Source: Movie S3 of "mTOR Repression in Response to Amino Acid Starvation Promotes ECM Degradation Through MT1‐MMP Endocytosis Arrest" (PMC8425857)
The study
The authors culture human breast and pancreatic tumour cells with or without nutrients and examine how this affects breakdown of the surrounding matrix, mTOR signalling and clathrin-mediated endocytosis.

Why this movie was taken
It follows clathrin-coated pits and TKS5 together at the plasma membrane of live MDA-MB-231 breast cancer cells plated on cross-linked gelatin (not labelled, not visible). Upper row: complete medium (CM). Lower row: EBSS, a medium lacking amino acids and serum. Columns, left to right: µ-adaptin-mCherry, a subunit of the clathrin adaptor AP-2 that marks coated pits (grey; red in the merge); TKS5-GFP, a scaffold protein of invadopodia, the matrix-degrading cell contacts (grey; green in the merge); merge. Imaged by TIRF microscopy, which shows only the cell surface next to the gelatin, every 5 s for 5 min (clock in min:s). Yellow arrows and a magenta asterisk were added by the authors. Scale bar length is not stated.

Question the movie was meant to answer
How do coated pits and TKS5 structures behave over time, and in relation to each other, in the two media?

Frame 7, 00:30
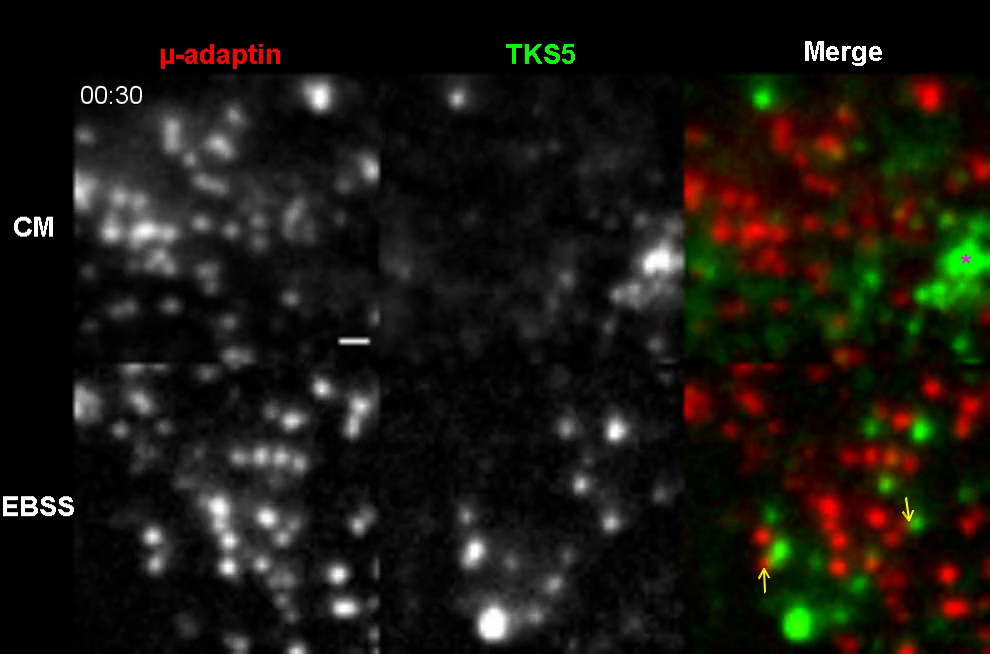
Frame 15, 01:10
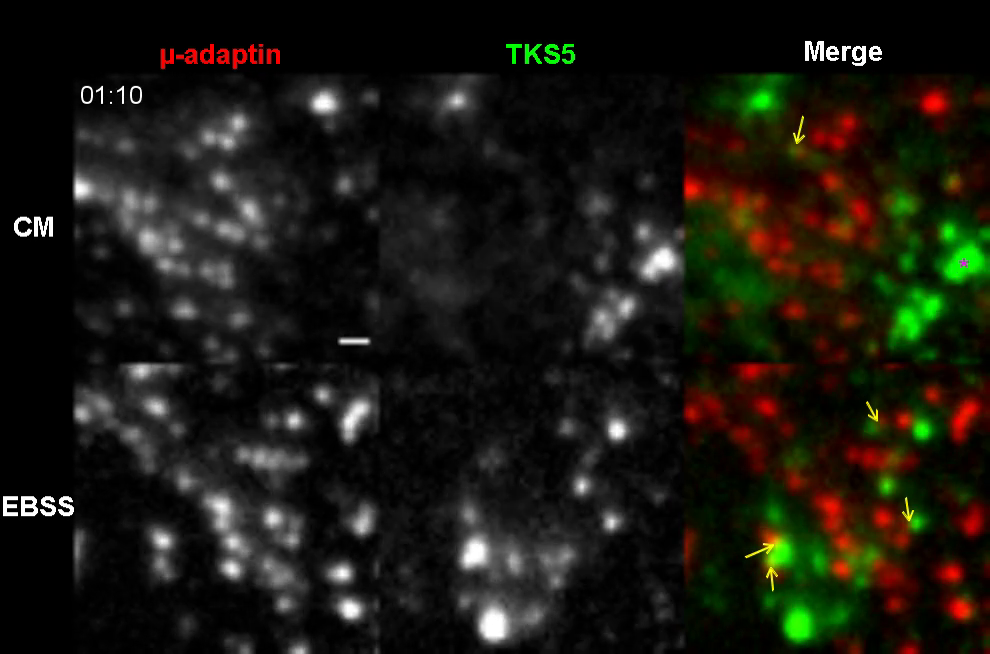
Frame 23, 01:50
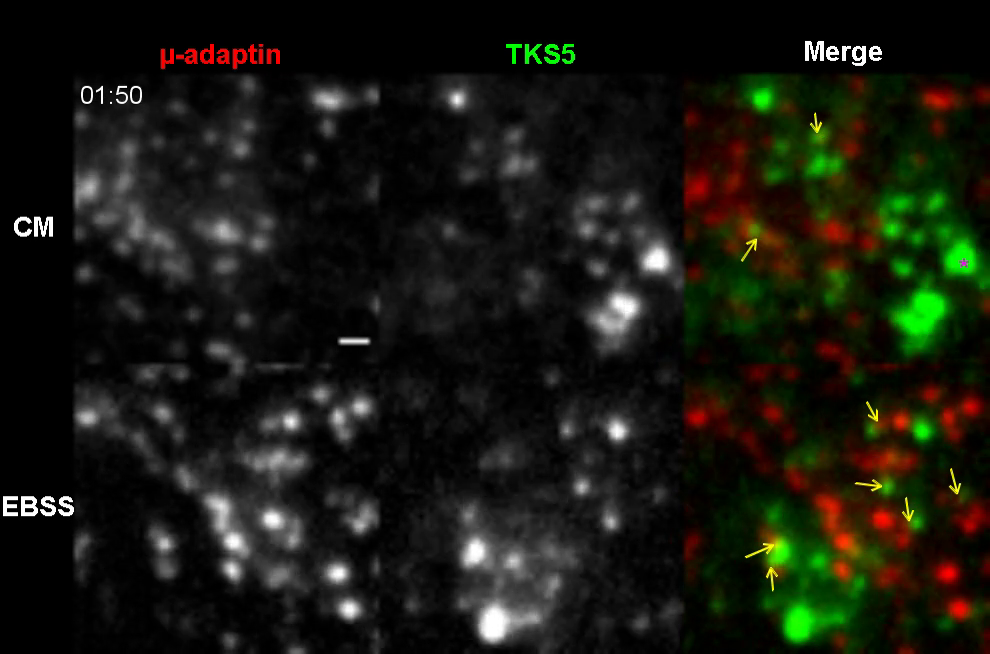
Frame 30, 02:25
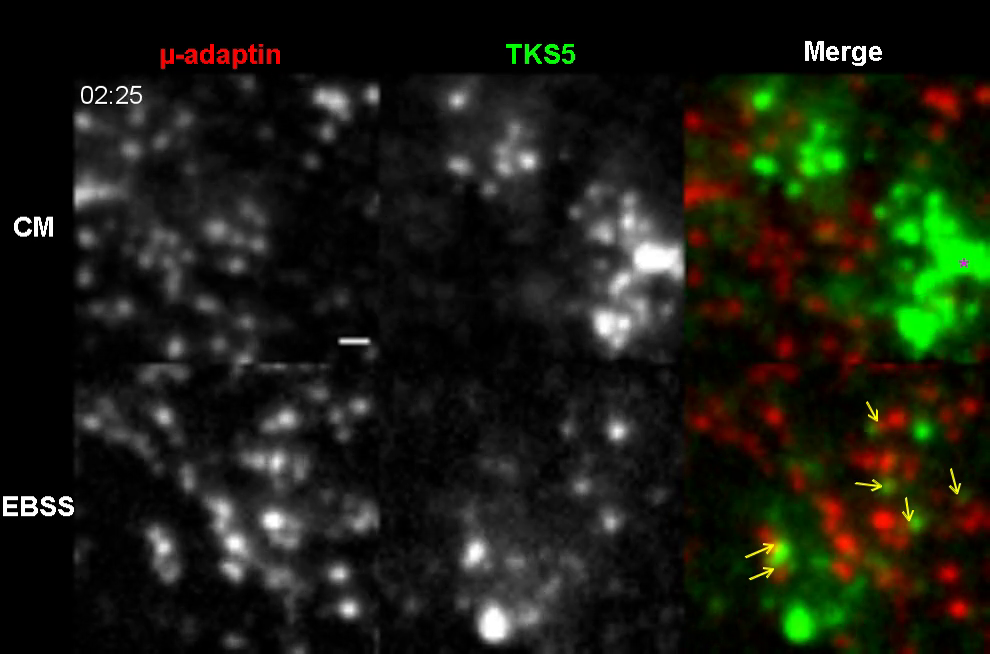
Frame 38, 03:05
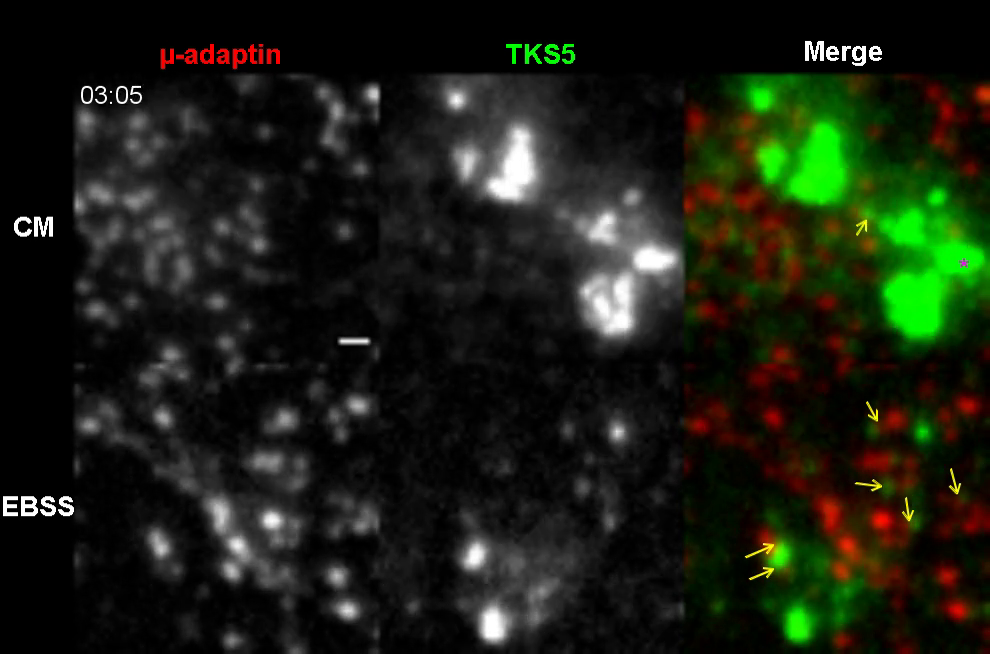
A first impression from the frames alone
AP-2 leaves the future TKS5 domain before TKS5 fills it and does not return. Seen: AP-2 sites beside the marked assembly fade from about 00:25 and the patch is nearly empty by about 01:15. The main TKS5 expansion follows after about 01:30, and the patch stays AP-2-poor to 05:00. Earlier measurement in the notes: AP-2 there falls from about 0.8 to 0.2 relative to the opposite half of the field. Inference: dense TKS5 cannot be what first excludes the coats. An earlier layer, such as branched actin, a phosphoinositide switch away from PI(4,5)P2 (which AP-2 needs), or a membrane shape change, may clear the patch and make it permissive for TKS5. Local membrane lifting is an alternative, but TKS5 stays visible there throughout.

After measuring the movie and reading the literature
Endocytic pits vanish as invadopodium spreads, unevenly before TKS5
In one fed breast cancer cell, endocytic coat sites disappear from the membrane that an invadopodium scaffold protein later covers, but an empty interval before dense scaffold arrives stands out in only one of three parts, and it vanishes when faint scaffold signal is counted.

What could not be tested comes first. This is one cell and one connected event; neither other movie has AP-2, the starved cell has no growing domain, and no actin, lipid or membrane marker was imaged. The proposed causes are therefore untested. One test came out unhelpful: new coat births were too few to show that coat formation is suppressed.

Seen: AP-2 coats leave the membrane that a large TKS5 assembly later occupies, and do not return in strength. Spots drop from 3.8 per frame in the first minute to 0.65 after 2:00, with each frame scaled for dimming. In the upper lobe AP-2 falls to 0.26 of its start by 60-80 s; 0 of 190 overlapping placements of that shape on TKS5-free membrane fall as far. Bleaching or display scaling alone does not give this. The most sensitive spot threshold shows a weaker fall, to 0.63.

The order holds for dense TKS5 in the main domain but not generally. A clear gap before TKS5 onset stands out in 1 of 3 parts: the upper lobe, AP-2 half-fall 35 s, TKS5 10% onset 85 s, half-rise 145 s. In the lower lobe onset (40 s) matches AP-2 half-fall (45 s), and TKS5 is there from 0:10-0:25 as an arm and puncta touching coats. In the offshoot coats last to 115-140 s with TKS5 alongside. Against dense TKS5, AP-2 goes first at 28 of 32 upper, 19 of 23 lower and 15 of 37 offshoot points; against faint TKS5, at 15 of 32, 9 of 23 and 1 of 37. The faint cut-off nears background, and a stricter AP-2 cut-off keeps a 30 s upper-lobe gap against sustained TKS5.

Inferred: coats finish and are not replaced as sparse TKS5, or actin with it, enters. An earlier layer is possible in the upper lobe. Lifting also remains open: AP-2 haze dims on the right, and the early TKS5 floor is at black level.

The paper does not describe this sequence. One of two CM kymograph sets in Fig 4i pictures it; Fig 4d profiles in CM look mostly flat; Fig S4 has no time series. The nearest paper opened, PMC7070051, reports clathrin and Dab2 leaving as podosome actin assembles. What is left as new is the AP-2 versus TKS5 timing in one event.

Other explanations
1. An unseen early layer (branched actin, PI(4,5)P2 loss, membrane shape) clears coats first: about 18%. For: about 50 s from AP-2 half-fall to TKS5 10% onset in the upper lobe, with loss specific to that membrane (0 of 190 control placements). Against: 1 of 3 parts only; the gap goes to 0 s at the faint cut-off with AP-2 cut-off 35. Untested: no marker. The reader's point that dense TKS5 is not the first excluder holds for the upper lobe; sparse TKS5 is not excluded.
2. Local lifting or change in evanescent depth: about 15%. For: AP-2 haze floor in the upper lobe falls from 39-66 to about 12 by 60 s, and mean AP-2 also falls over TKS5-free upper-right membrane, 46-63 to about 30. Against: that zone keeps its spots; TKS5 puncta are visible in the patch. The early TKS5 floor is about 3 levels, black level, so it cannot report lifting. Untested: no membrane dye.
3. Coats pushed or flowing sideways: about 7%. For: one offshoot track displaced about 33 px, linking error possible. Against: most tracks end inside.
4. Bleaching or scaling alone: about 3%. Global AP-2 mean drops from 44 to 21, but scaled counts and moved masks argue against it. 
Remainder: none of these.

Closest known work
NEAREST: PMC7070051 (opened at passages). In REF52 cells on RGD membranes clathrin light chain and Dab2 dissociate from the podosome as F-actin polymerises; clathrin is fully gone when DNM2 peaks, before the F-actin peak. Same: coats leave a forming invadosome-type contact before it peaks. Differs: fibroblast podosome-like contacts, Dab2/clathrin, no TKS5 or AP-2. LEFT AS NEW: only the AP-2 versus TKS5 timing in one cancer-cell event, with an upper-lobe gap. 
PMC8425857 (source, opened): Fig 4i pictures AP-2 followed by TKS5, no order claimed. 
PMC3857171 (opened at passages): Fig S1 legend says clathrin-coated pits form around v-Src invadosomes; static, no order. 
PMC5511353 (opened at passages): actin/N-WASP-dependent disassembly of clathrin plaques on LPA; no invadopodium. 
PMC7663256 (opened at passages): TKS PX domain binds phosphoinositides; background only. 
No paper timing AP-2 loss against TKS5 onset appeared in ten searches of openly licensed titles and abstracts (34 and none closer); absence there is weak evidence.

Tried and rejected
Bleaching or scaling as sole cause: rejected by scaled counts and moved masks. Duplicate frames: none, minimum frame difference 4.2. 
Prediction test: 38% of newly cleared right-half pixels become TKS5 domain vs 22% of all early AP-2-positive pixels there; but never-TKS5 right-half points are 23-41% cleared and offshoot points 1-4%. Early clearing is a poor predictor outside the main domain. 
Offshoot spot loss is less exceptional: at thresholds 10 and 15, 0 of the CM placements but about 2% of the EBSS placements are as low, and 6-11% at threshold 6. 
Births: too few to show suppressed coat formation. 
TKS5 cut-off scan added: at cut-offs 15-20, near background, AP-2-first drops to 4 and 9 of 32 upper-lobe points. 
Window-shift motion estimate failed on a software error; replaced by tracks. Supplement page 35 could not be shown.

